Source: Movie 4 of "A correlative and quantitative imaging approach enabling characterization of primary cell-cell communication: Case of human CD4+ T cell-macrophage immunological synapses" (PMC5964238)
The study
The authors use primary cells from human blood, CD4+ T cells and monocyte-derived macrophages (MDMs) from the same donor. They film T cells added to MDMs, track each T cell and record its calcium, with or without bacterial superantigen (sAg), which crosslinks MHC class II to T cell receptors.

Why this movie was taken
It gives close-up views of individual T cells among MDMs. Six panels: top row, untreated MDMs (-sAg); bottom row, MDMs pulsed with superantigen (+sAg). MDMs are labelled with CFSE and shown in grey to white. T cells carry the ratiometric calcium dye Fura-2; the colour bar gives the 340:380 ratio from 0.5 (dark blue) to 2.0 (white), higher meaning more cytoplasmic calcium. Red and white lines are T cell tracks; the movie has no colour key for them. T cells were perfused over the MDMs, with fluid flow slowing afterwards. Widefield fluorescence; in these assays images were taken every 10 s, typically for about 20 min. No clock is printed; scale bar length is not stated for this movie.

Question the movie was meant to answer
How do the calcium level and the movement of individual T cells vary over time near MDMs, with and without superantigen?

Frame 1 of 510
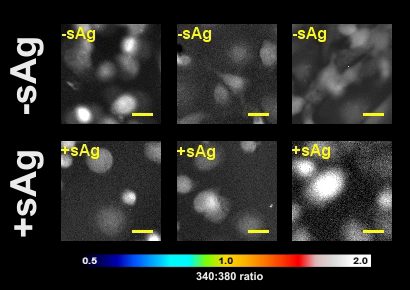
The system is a meeting between two immune cells: macrophages, which display MHC class II, and CD4+ T cells, which crawl over them and test that surface with their receptors. Because both come from one donor, untreated macrophages should give little foreign stimulus. Superantigen bypasses peptide recognition by bridging MHC class II to T cell receptors carrying suitable Vβ chains, so probably only some T cells can respond. From other work, receptor triggering activates PLCγ1, IP3 empties the ER calcium store, and STIM1 then opens ORAI1 channels in the plasma membrane. The resulting calcium rise helps switch on NFAT and often slows or stops the cell. The experiment asks whether calcium and movement change together, cell by cell, once contact is made.

At this point the macrophages are waiting alone: all six fields contain CFSE-labelled cells, but no Fura-2 ratio signal or track, so no T cell contact or calcium response can yet be scored. Some untreated macrophages are spread or tapered, with processes reaching between neighbours, while those in the superantigen fields look mostly round and more scattered. With so few cells, that difference may reflect local density, adhesion or focus rather than superantigen. Their varied brightness reports CFSE content and display scaling, not calcium.

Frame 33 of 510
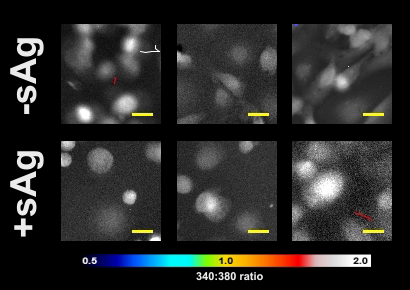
T cells are starting to reach the macrophages, and the few readable ones are near calcium rest. Small Fura-2 signals appear in one superantigen field, first at its edge and later between macrophages, and now at the edge of one untreated field. All sit at the low end of the ratio scale. The edge signal in the superantigen field lasts one sample, so that T cell was probably carried past by the flow. The one between macrophages stays: a track starts where its signal was and extends toward the large macrophage. It has only lost its readable ratio, probably because resting calcium lies at or below the bottom of the displayed scale, although dim or defocused dye could do the same.

The first untreated tracks look similar. One T cell runs almost straight away from a bright macrophage, then turns sharply, while another covers only a short path beside a macrophage. Straight runs suggest drift, and the turn may mark brief adhesion or crawling.

The untreated macrophages are themselves motile: a central cluster separates into a tapered cell and a compact, brighter one, probably by retraction and rounding. This happens without superantigen or a visible T cell contact.

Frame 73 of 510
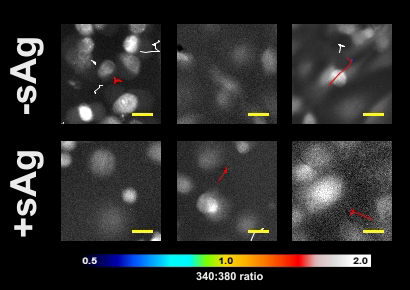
T cells are changing from being carried by flow to staying put, in both conditions. In two superantigen fields, straight tracks now end in tight knots, in open space beside macrophages rather than on them. In one untreated field, a track also stays knotted beside a macrophage while new short, bent tracks appear. Slowing flow and integrin adhesion probably explain this, since arrest without superantigen cannot be credited to receptor triggering.

The most informative encounter is in another untreated field: a T cell overlaps the central bright macrophage, moves past it and then turns, its faint Fura-2 signal staying near the bottom of the scale. Overlap in widefield does not prove membrane contact, but a brief touch without calcium release fits weak self-recognition. The knotted superantigen-field cells show no readable ratio. One of them was at the bottom of the scale when first seen, so they are probably resting below the displayed range, though a loss of dye signal cannot be excluded.

The compact macrophage that rounded up earlier stays rounded but now overlaps its tapered neighbour.

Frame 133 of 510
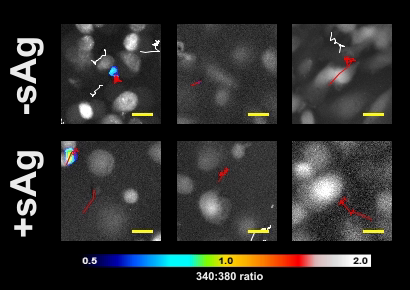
A T cell in a superantigen field now shows the first sustained calcium signal. Its track runs along the macrophages at the field's edge and turns back there for several samples without a readable ratio. A Fura-2 signal then appears over the macrophages in one 10 s step, its centre already near 1.0, and grows through the current frame. This fits superantigen-driven receptor triggering, with store release probably sustained by ORAI1 entry. The visible rise follows the cell's slowing, although calcium below the readable range is unseen. The low-ratio rim may reflect weak edge signal rather than a calcium gradient.

Calcium activity is not exclusive to superantigen. A T cell beside an untreated macrophage rises from the bottom of the scale, fluctuates below 1.0, and shifts toward the macrophage; weak self-recognition or adhesion signalling could do this. In another untreated field, an elongated signal slightly above 1.0 flashes beside a knotted track for a single sample, around frame 117. It may be a brief transient, or a passing cell whose movement between the two excitation exposures distorted the ratio.

Arrest is reversible: one knotted superantigen-field cell resumes moving, then knots again beside a large macrophage. Another stays confined in open space. Neither has a readable ratio, so raised calcium is unlikely to have stopped them.

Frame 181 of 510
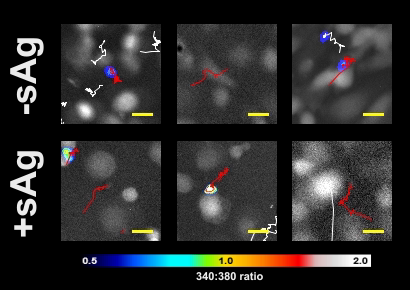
A T cell in a superantigen field gives the clearest triggering sequence so far. It leaves its long confinement in open space, moves to a large macrophage's edge while its ratio is near the bottom of the scale, then climbs to the top within a few samples. It stays there, with almost no displacement, through the current frame. Approach at low calcium followed by a rise at the macrophage fits superantigen engaging its receptors. The plateau probably needs ORAI1 entry, since store release alone is usually brief. The edge-field responder also stays raised, at around 1.0.

Untreated T cells signal too, but briefly: one beside a macrophage becomes readable, rises close to 1.0 and falls back, while another fluctuates up to about 1.0 before dropping. Weak self-recognition or adhesion could release calcium without sustaining it. A third T cell keeps moving across a spread macrophage. Superantigen does not guarantee arrest: another T cell leaves its knot beside a macrophage, its calcium unreadable.

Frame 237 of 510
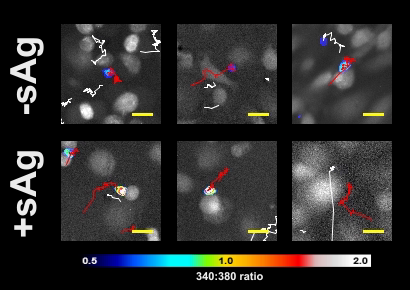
A second T cell in the superantigen fields now repeats the triggering sequence. It leaves its earlier stopping place and moves toward a small round macrophage. Its Fura-2 ratio becomes readable near the bottom of the scale beside that macrophage, then reaches the top by the next sample, 10 s later, with the cell against the macrophage edge. The abrupt rise fits superantigen crosslinking many receptors at once, with store release quickly joined by calcium entry.

Responses then differ in course: the earlier strong responder stays high and anchored, probably through continued ORAI1 entry, whereas the edge-field responder eases below 1.0, perhaps as extrusion catches up or receptors signal less. In the third superantigen field, a T cell held beside the large macrophage gives only a brief, faint low-ratio signal, so stopping there need not mean triggering.

Untreated T cells still fluctuate. One at a macrophage edge climbs toward 1.0 and partly falls back. Another spikes to about 1.0 or slightly above for a single sample around frame 229, then drops below it by the next, so release can be strong without being sustained. The cell that crossed the spread macrophage has slowed, and its ratio, now readable, is near the bottom.

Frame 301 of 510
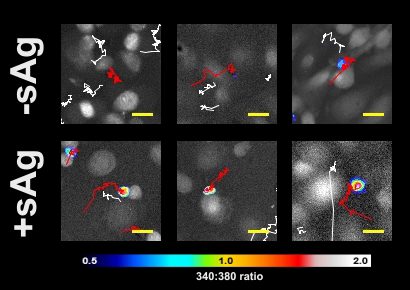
A third T cell in the superantigen fields is now strongly activated. It is the one held beside the large macrophage, which had shown only a faint, brief low ratio. Its Fura-2 signal returns entirely near the bottom of the scale, reaches about 1.0 in the next 10 s sample, and climbs well above that within another one or two. Such a fast climb fits superantigen triggering, although the cell sits in a gap on the far side of its track and overlap with a macrophage is not clear. A neighbouring T cell, also stopped by the large macrophage, shows only a low ratio for about 100 s before fading, so similar surroundings yield different responses, perhaps because only some Vβ chains bind.

The two anchored responders stay high, consistent with continued ORAI1 entry. The edge-field responder instead drops near the bottom and partly recovers, so its earlier easing was part of a fluctuation.

Without superantigen, the cell that crossed the spread macrophage rises to about 1.0 or slightly above while nearly stationary, holds for well over half a minute, then falls to the bottom. The other two followed untreated cells also decline, one rebounding slightly. Duration now separates the conditions better than whether calcium rises at all.

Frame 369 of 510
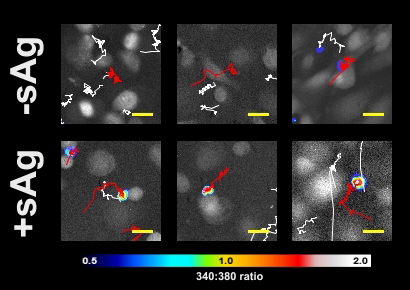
The superantigen fields still hold the sustained calcium responses, though the three strong responders are diverging. The cells beside the large macrophages keep high centres and barely move, which fits continued receptor signalling with ORAI1 entry balancing calcium extrusion. The responder beside the small round macrophage shifts slightly from it, and its visible ratio eases toward about 1.0. Loosened contact could weaken triggering, but the track covers part of the cell. The edge-field responder sinks near the bottom for several samples, then partly recovers, so superantigen can also accompany fluctuating signalling.

The followed untreated T cell with the clearest signal stays low, rises modestly, then falls near the bottom without leaving its macrophage; staying put therefore does not require raised calcium. Nearby, another low-ratio T cell is intermittently readable as it moves.

Other T cells in the superantigen fields keep travelling. One leaves almost straight from beside an anchored responder, probably drifting rather than forming a stable contact; its calcium is unreadable.

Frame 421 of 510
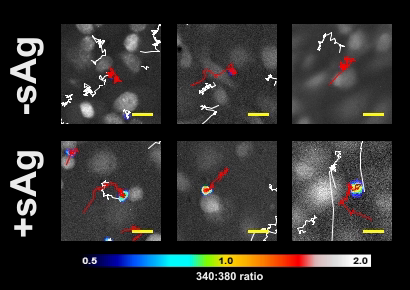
The superantigen-activated T cells are moving from their calcium peaks to lower, still raised levels. Beside the large macrophages, both anchored responders lose their near-maximal centres and settle around 1.0 or somewhat above, one shifting slightly. The responder beside the small round macrophage slips below 1.0 with little movement. Arrest therefore outlasts peak calcium, so loosened contact is not the only explanation for the easing I noted earlier. Receptor internalisation, slow ORAI1 inactivation and faster PMCA pumping could all lower the plateau; focus jumps, dye signal and track overlay make exact values uncertain. The edge-field responder first rebounds to about 1.0, around frames 373–385, then falls back to the bottom: repeated rises from one stopped cell suggest renewed bouts of signalling rather than a single plateau.

Among untreated macrophages, one followed T cell makes another small calcium transient: it becomes readable at a low ratio, rises toward but not clearly above 1.0, then fades within a few samples, staying beside its macrophage. The brightest earlier untreated cell becomes unreadable, and the one that crossed the spread macrophage reappears near the bottom. Weak contact signalling may recur here without building a plateau.

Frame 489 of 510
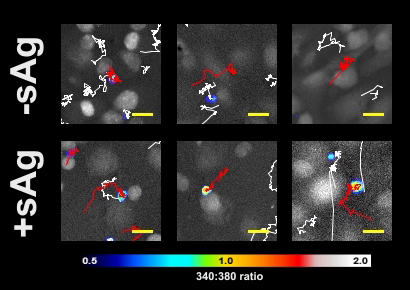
The superantigen-activated T cells are now in a maintenance phase. Both anchored responders beside the large macrophages keep their centres at about 1.0 or somewhat above and barely move, so calcium entry is probably still balancing extrusion. The responder beside the small round macrophage stays below 1.0, and the edge-field responder sinks again near the bottom.

A further T cell in the third superantigen field begins to signal late: beyond its old knot near the large macrophage, it becomes readable at a low ratio, rises to just below 1.0, then partly falls. Late or weak receptor engagement could explain this, but it sits in a gap without clear macrophage overlap, and a transient this size also occurs without superantigen.

Untreated T cells show just that. Two followed cells each rise briefly, staying below 1.0, and drop back within a sample or two without leaving their macrophages. Another moves toward a macrophage and becomes readable, but only near the bottom, so proximity alone still does not build a plateau.

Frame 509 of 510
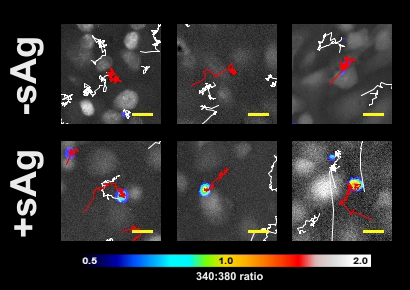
The superantigen-activated T cells end the movie stopped, each at a different calcium level. The responder at the large macrophage's edge drops from a centre somewhat above 1.0 to about 1.0 or just below, without leaving its site. Slower ORAI1 entry or stronger PMCA extrusion could explain this, but its macrophage blurs steadily over the same samples, and earlier focus jumps lowered this cell's ratio briefly, so a real fall is uncertain. The strong responder in the third field still holds about 1.0 or slightly above, the one beside the small round macrophage eases further, and the edge-field cell stays near the bottom. The late signaller weakens without building a plateau.

Among untreated macrophages, the T cell that had moved in rises slightly, falls within a few samples and becomes unreadable, while another travels out of its field with unreadable calcium.

In these few cells, superantigen is distinguished by higher, longer-lasting calcium, probably from sustained receptor engagement. Arrest alone is a poor proxy: cells stay put at low calcium in both conditions.

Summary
CD4+ T cells meet macrophages and test their surfaces. Superantigen bridges MHC class II to T cell receptors; from other work, triggered receptors release stored calcium and open ORAI1. No clock is printed, so I give frame numbers; each image is held for about four frames, which at 10 s per image makes the movie about 20 min.

Macrophages were alone at frame 1. The first low-calcium T cells appeared by around frame 33, and several had stopped in both conditions by frame 73. Among superantigen-treated macrophages, the edge-field T cell reached about 1.0 by frame 133. A second moved from open space to a macrophage at low calcium, then peaked within about 20 s (149–157). A third rose from the bottom to the top of the scale in one 10 s step beside a small round macrophage (225–229), and a fourth climbed from the bottom to well above 1.0 in 20–30 s (285–297). The small-macrophage responder eased from about frame 300 and the other two strong responders from about 390, all nearly still; the edge-field cell fluctuated down to near the bottom. Among untreated macrophages, T cells made lower, shorter rises, the largest around 1.0 or slightly above between frames 117 and 277, and often stayed put at low calcium.

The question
Partly answered. With superantigen, three T cells reached well above 1.0 and stayed raised for many frames (157–421); one fluctuated. All three were seen rising from the bottom of the scale, and two had visibly approached a macrophage just before. Without superantigen, T cells flickered, mostly below 1.0, and fell back within seconds to about a minute and a half. A wider companion movie of one donor (Movie 3) points the same way: at sampled times from its frame 121 on, the untreated field held 0–3 coloured T cell signals and the superantigen field 4–17. Movement separated the conditions poorly: cells wandered, drifted or stopped in both, and superantigen responders stayed in place as calcium fell (421, 509).

The limits are few, selected close-ups, tracks covering cells, focus drift, and widefield overlap that cannot prove contact. Many tracked cells show no ratio; because most signals appear and fade through the lowest ratio, these cells are probably at resting calcium, but dim dye is possible. The close-ups illustrate individual behaviour but not causation.

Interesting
1. Arrest outlasts peak calcium. T cell receptor triggering can block human T cell migration for up to 2 hours after the stimulus is removed, through Rac and lost polarity (PMC2928276), so the stop need not track calcium; LFA-1 adhesion may also hold the cells. I am fairly confident of the pattern, but not the mechanism. Test: block Rac, LFA-1 or ORAI1 after arrest and measure release and speed.

2. Superantigen responses differ within one field: the edge-field cell fluctuates, rebounding more than once, while its neighbour near the small macrophage peaks and slowly declines. Vβ usage, superantigen load or contact area could explain this. I am confident they differ, but unsure why. Test: stain Vβ chains after imaging, vary superantigen dose, and image contacts confocally.

3. T cells beside untreated macrophages make repeated small transients without leaving. This could be weak self-peptide recognition or integrin signalling. It may also need no macrophage: human T cells migrating alone show spontaneous calcium signals that coincide with pauses, and blocking Orai1 makes pauses rarer (PMC5747518). Confidence is moderate, because faint signals and focus affect the ratio. Test: block MHC class II, integrins or ORAI1, and compare T cells without macrophages.

